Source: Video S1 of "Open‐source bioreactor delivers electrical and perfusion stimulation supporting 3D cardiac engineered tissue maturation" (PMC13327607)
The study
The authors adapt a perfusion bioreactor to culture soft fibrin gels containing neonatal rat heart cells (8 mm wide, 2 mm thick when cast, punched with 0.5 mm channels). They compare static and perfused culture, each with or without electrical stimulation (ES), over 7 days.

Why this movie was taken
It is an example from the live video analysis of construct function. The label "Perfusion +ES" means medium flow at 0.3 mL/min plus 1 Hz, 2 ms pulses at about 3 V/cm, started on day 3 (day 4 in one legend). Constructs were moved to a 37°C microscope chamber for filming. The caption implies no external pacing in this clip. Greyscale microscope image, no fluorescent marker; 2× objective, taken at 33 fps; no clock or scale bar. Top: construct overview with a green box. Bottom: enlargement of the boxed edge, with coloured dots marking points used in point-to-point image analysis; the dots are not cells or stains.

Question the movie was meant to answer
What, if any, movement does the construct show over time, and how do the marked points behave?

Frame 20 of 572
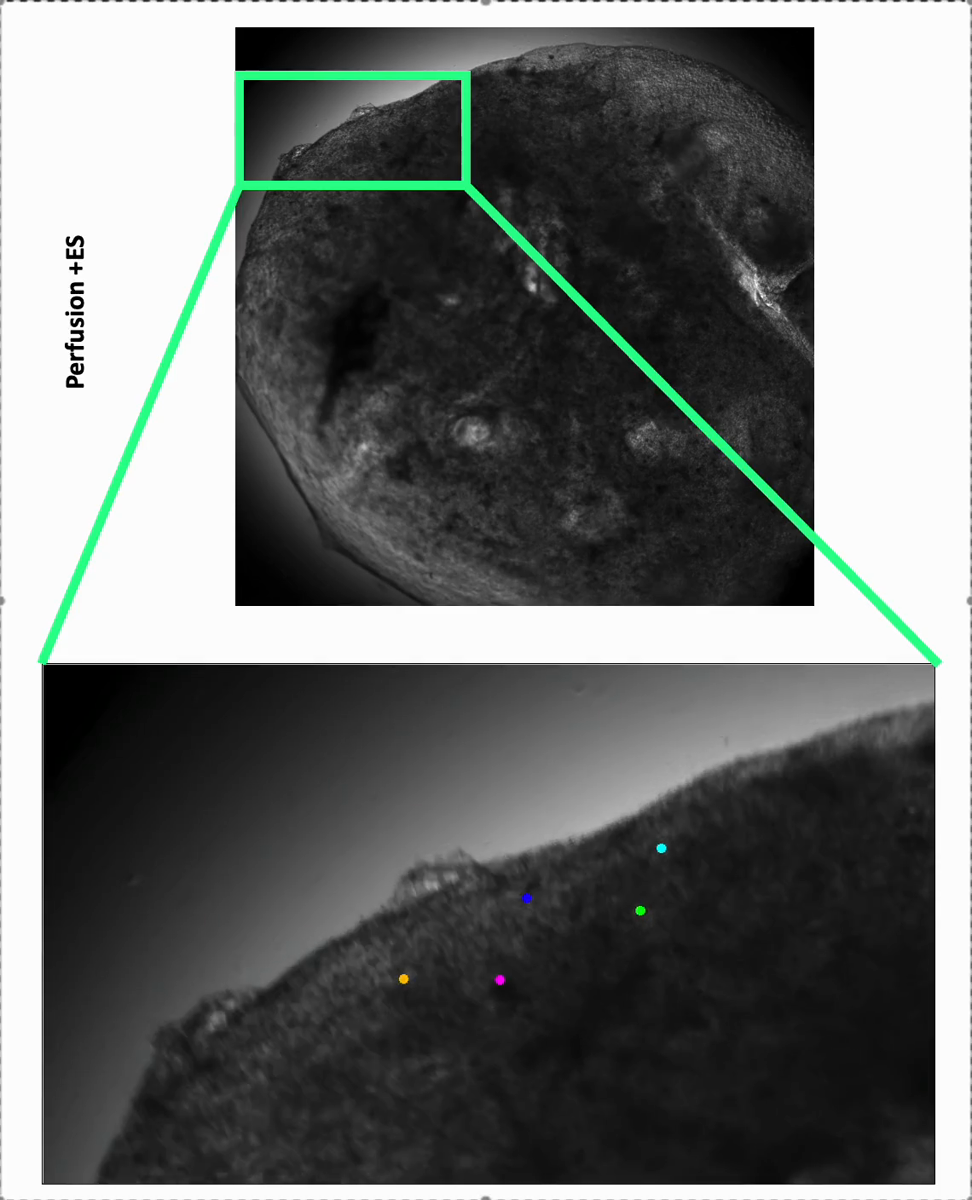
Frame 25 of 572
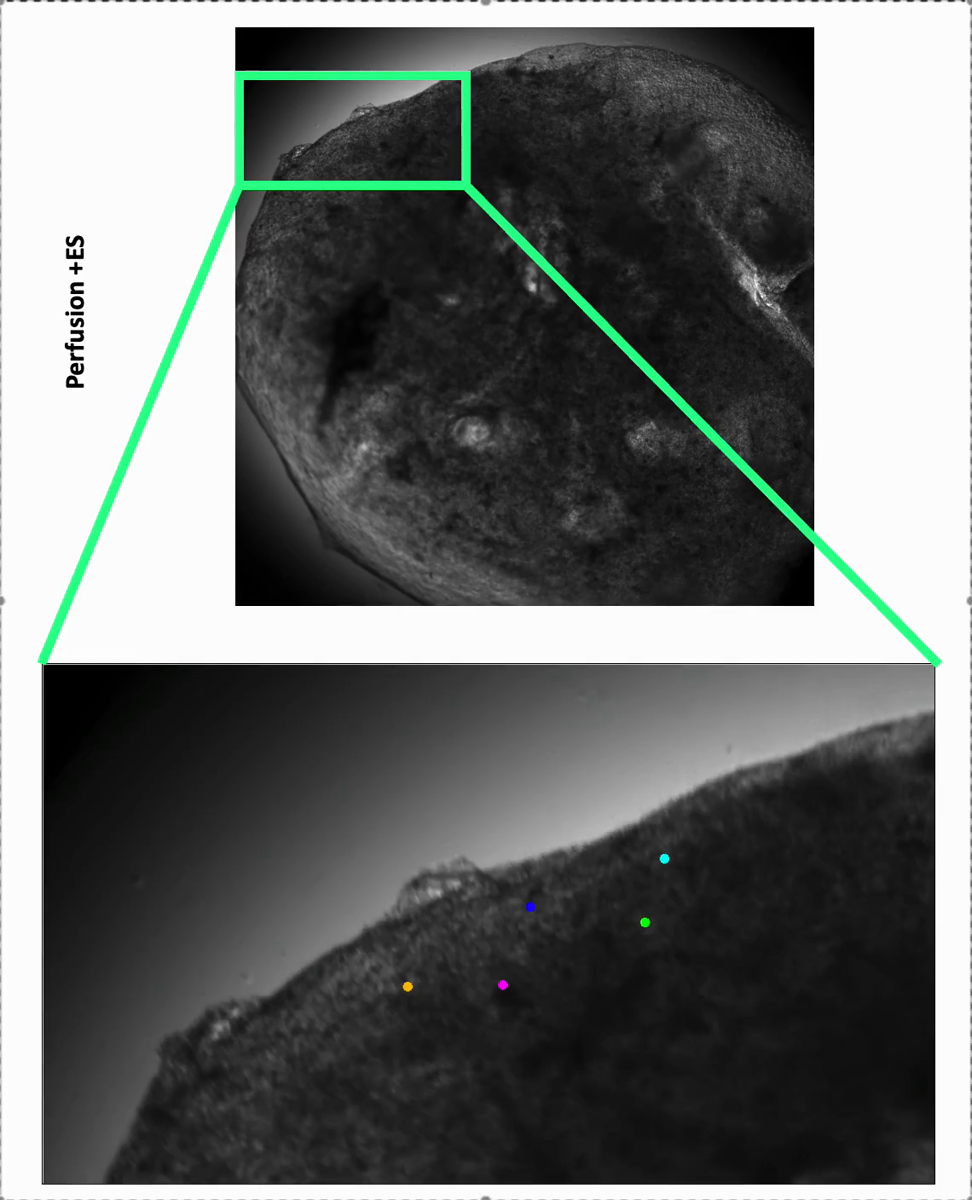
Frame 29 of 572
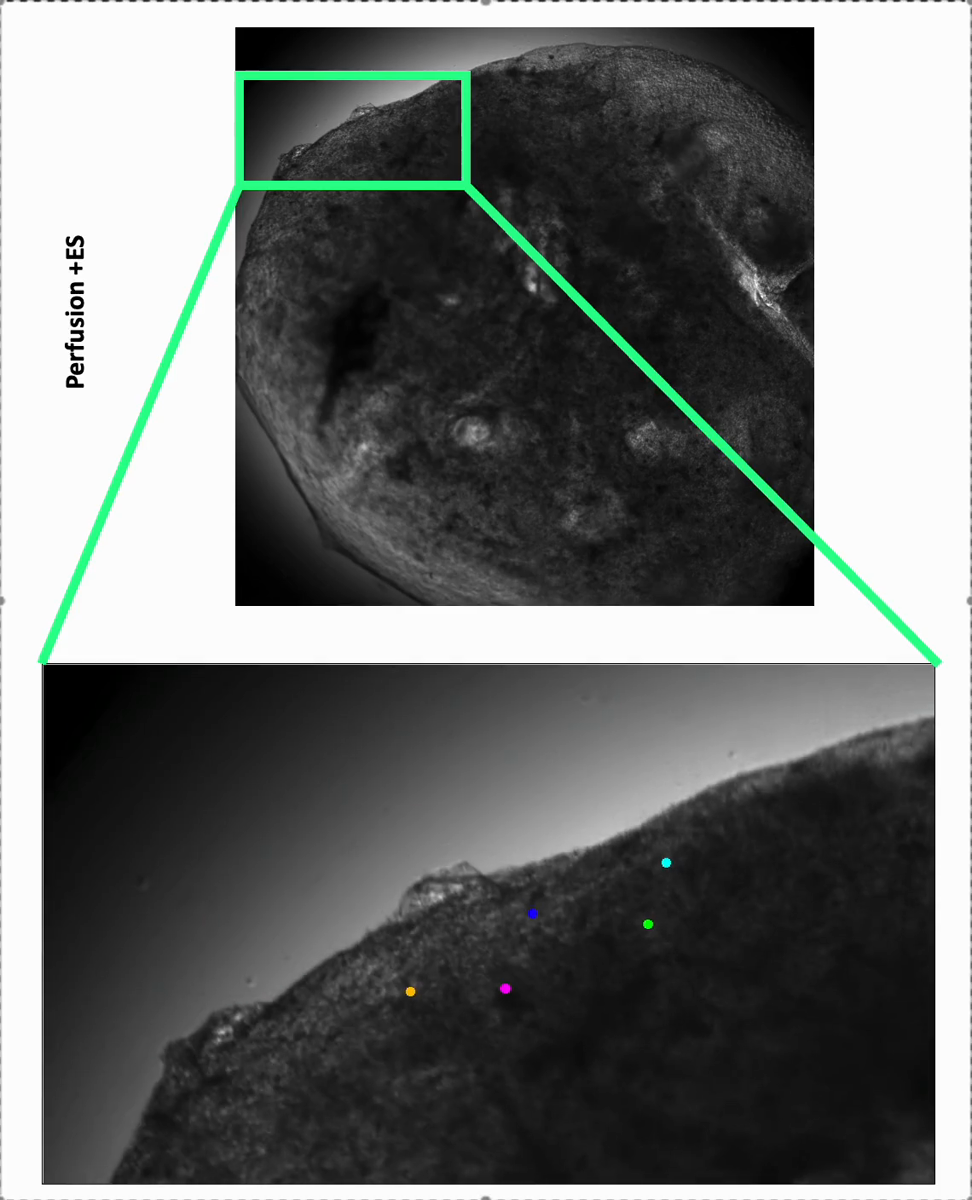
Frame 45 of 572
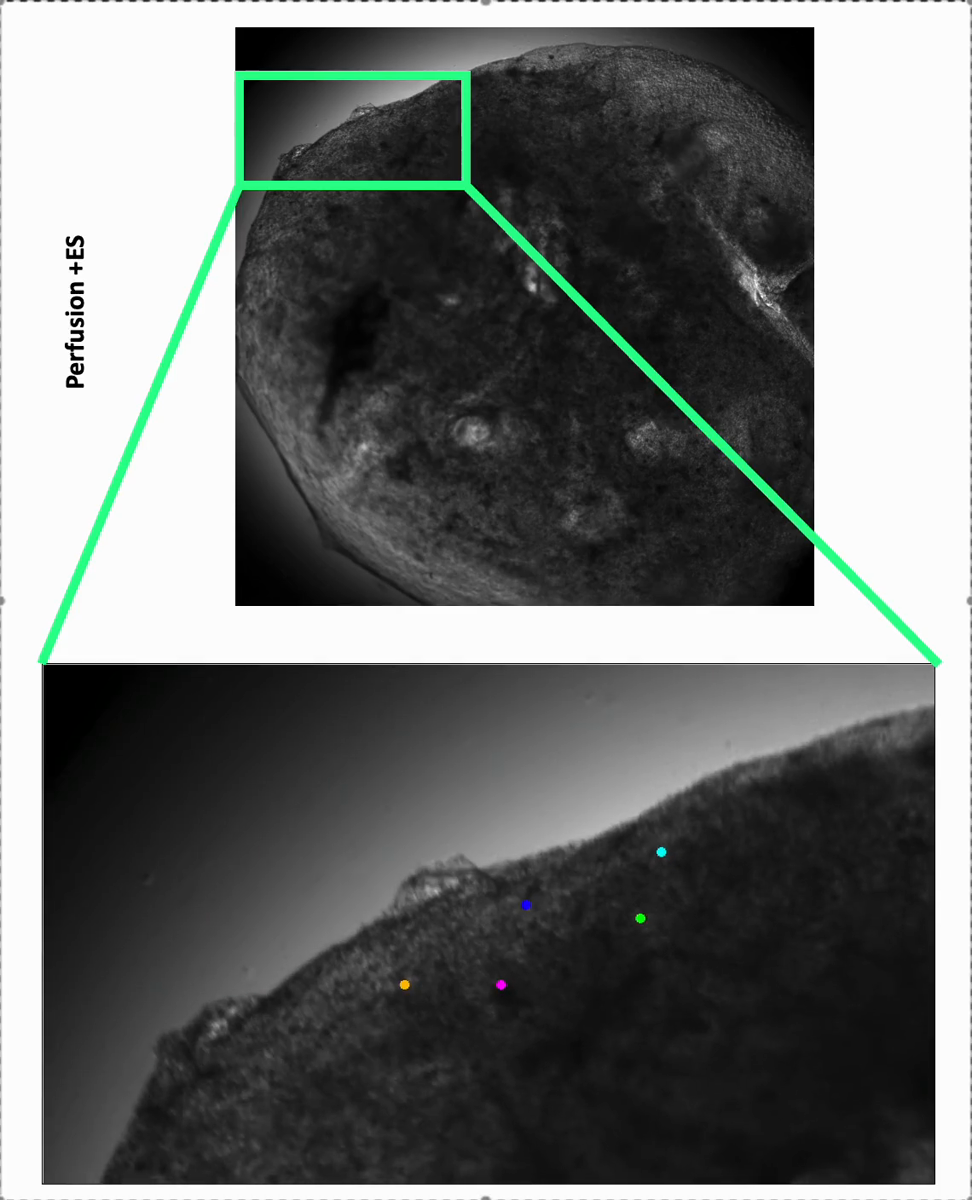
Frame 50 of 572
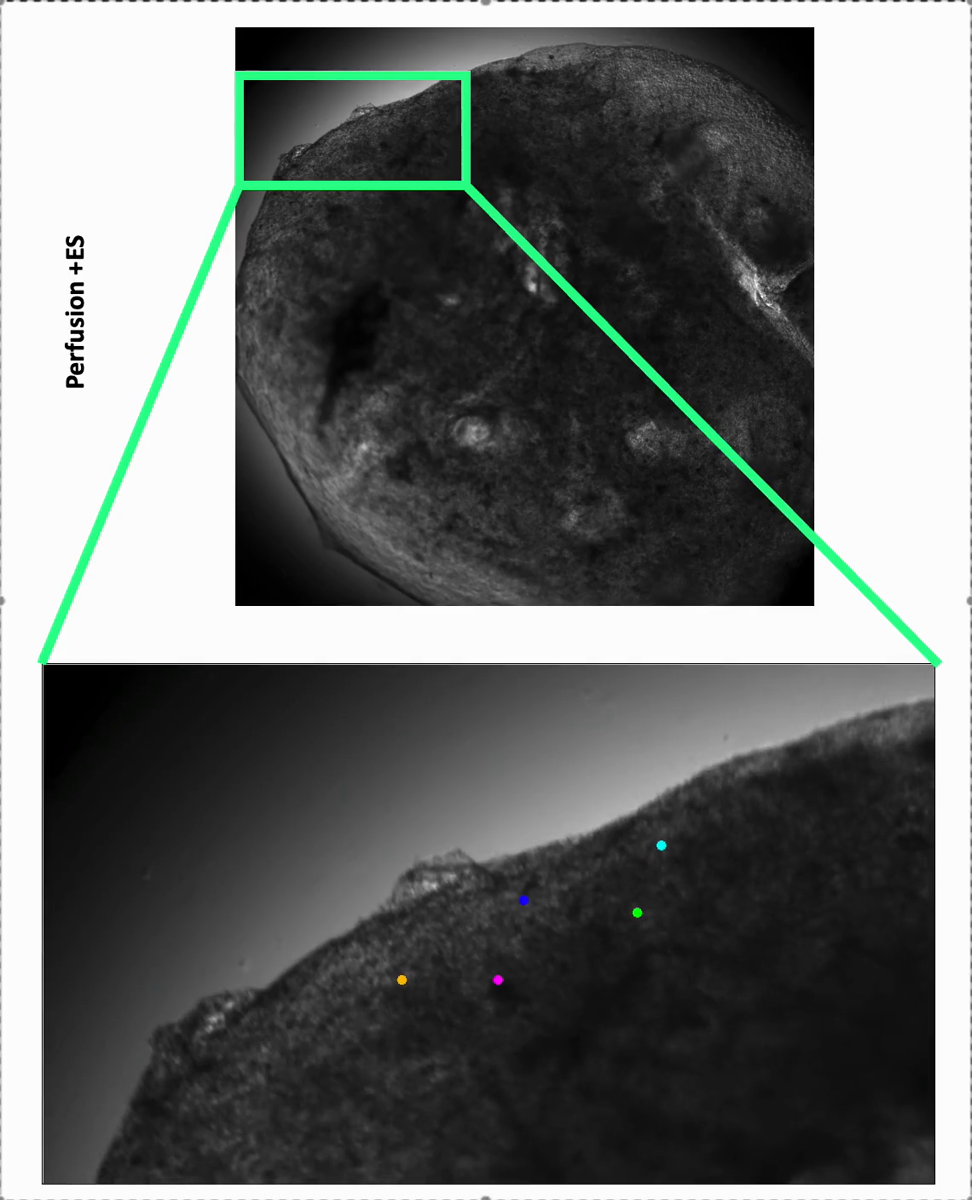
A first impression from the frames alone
Shortening is concentrated in an outer layer, more steeply than in a uniformly contracting disc. Seen: at the peak the rim has moved two to three times as far as the deepest gel in view, and the layer beneath it is compressed by about 5% (notes), re-expanding on recoil. Inference: the boxed region reaches only about a third of the construct radius in the overview, so a uniformly shrinking disc with a still centre would give a ratio of roughly 1.4. The steeper gradient could mean active myocytes concentrated in the better supplied outer layer, a stiffer or anchored interior, or a poorly contracting core. It could also be partly optical, because the dark, blurred interior is hard to track and may mix several depths.

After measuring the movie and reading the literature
Beating gel's rim outruns its deeper tissue
In both independent beats filmed of one lab-grown disc of rat heart tissue, one stretch of edge moved inward about two and a half times as far as tissue a millimetre deeper, with the shortening mostly spread over that whole depth; why it does so was not tested.

The cause of what follows is untested: no release, stiffness, calcium or radial-section data exist here. The sample is one construct, one stretch of rim and two independent beats, because the movie's second half replays its first.

A disc of fibrin packed with rat heart cells that shortened evenly and floated freely would move in proportion to distance from its still point. The first reader saw the rim outrunning deeper gel by more than that. The pixels agree in 2 of 2 beats: about 67 um at the rim against 27-28 um roughly a millimetre deeper, a ratio of 2.4-2.5 against 1.37 for a uniform disc with a still centre (micrometres rest on an inferred scale). A uniform contraction imposed on the same image was recovered correctly, even in the dark interior, and template size made no difference. The firmest measure ignores whole-body sliding: shortening across the rim exceeds that along it in 5 of 5 sectors and 2 of 2 beats, about 4% against under 2% overall.

The wording 'concentrated in an outer layer' fares less well. Only 2 of 5 sectors steepen toward the edge; in the other three, strain is almost constant as far in as can be measured. So this is not generally a thin skin of active cells. One pooled fit even put the lowest strain at the rim, though unstably.

The still-centre baseline is also doubtful. The vector movie, apparently of the same or a similar construct, shows the centre moving at peak and, late in the beat, strong inward motion at the upper-left rim but little at most others. It offers no clean repeat at peak, since its vectors are incoherent in this quadrant.

My preferred cause, about even odds, is attachment plus lopsided contraction. The gel sits on a silicone disc described by the authors as a stiff resistance, and motion decays over 0.8-1.6 mm, comparable with gel thickness. Against it, anchoring should steepen strain at the rim all round, which most sectors do not show. Concentrated myocytes look less likely, since troponin-positive cells are not edge-confined in the one example stained. A weak or stiff core, alignment and rim curling remain open.

The paper prints the vector map but reports only averages. The nearest opened paper already shows uneven strain in beating cardiac microbundles. What is left is a profile for one thick disc.

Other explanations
None of these was tested directly.
1. Myocytes concentrated in a better-supplied outer layer, about 10-15%. For: a dense aSMA-positive band near a construct surface in the one perfusion+ES example of Figure S3. Against: in that example cTNT cells are not confined to the edge; the strained zone reaches about 1 mm, beyond the 100-300 um diffusion limit quoted; perfusion channels also supply the interior (Figure 2d). Figure S2 photographs show channels spread over most of the gel, so I do not claim the rim is the worse supplied part. Sections have no radial position.
2. Poorly contracting or stiffer core, about 15%. For: dark interior, low late-phase central motion in S3. Against: no stiffness or viability map; the centre translates.
3. Regional strength or fibre alignment, about 15%. For: across-rim strain larger in 5 of 5 sectors; one-sided late S3 field. Against: an axisymmetric displacement gradient gives the same anisotropy without alignment; only one stretch of rim is measurable.
4. Mainly optical or tracking artefact, about 5%. Against: synthetic recovery and template independence. Not excluded as a contributor: projection through thick gel, rim curling, and especially the right-hand 12% strain.
5. Higher field dose at rims facing the electrodes in culture (about 6 v 3 V/cm), under 5%. Orientation of the filmed rim is unknown.

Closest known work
Nearest opened: PMC10965069 (MicroBundleCompute; passages read). Same: full-field strain in beating cardiac constructs 'consistently reveals heterogeneous contractile behavior', and its synthetic set includes a passive central inclusion. Differs: pillar-anchored microbundles, human cells, no rim-to-depth profile in the passages read. Left as new: the measured displacement and strain profile behind one free rim of a millimetre-thick perfused fibrin disc; no new mechanism.
PMC13327607 (source, opened): prints the vector map, no depth profile.
Abstracts only: PMC5067607 (boundaries steer contraction of active gels; same principle, different material); PMC6895104 (adaptive-reference image correlation of beating cardiomyocytes; method); PMC6240103 (perfusion plus stimulation bioreactor; platform).
Edge-weighted displacement in anchored contractile layers is general mechanics from background knowledge; I did not find a specific paper.

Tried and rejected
Tracking artefact in the dark interior as main cause: rejected by synthetic disc and three template sizes. Rigid translation as sole cause: rejected, strain anisotropy in 5 of 5 sectors and 2 of 2 beats. Panel aspect error: a 5% correction changes nothing material. Thin outer layer as a general description: rejected, supported in only 2 of 5 sectors. Pooled depth-band fits: mix sectors, gave unstable low rim strain. Four beats as replicates: rejected, loop. S3 arrows as micrometres: not used. My first statement that channels lie only in the middle of the disc: withdrawn after Figure S2.

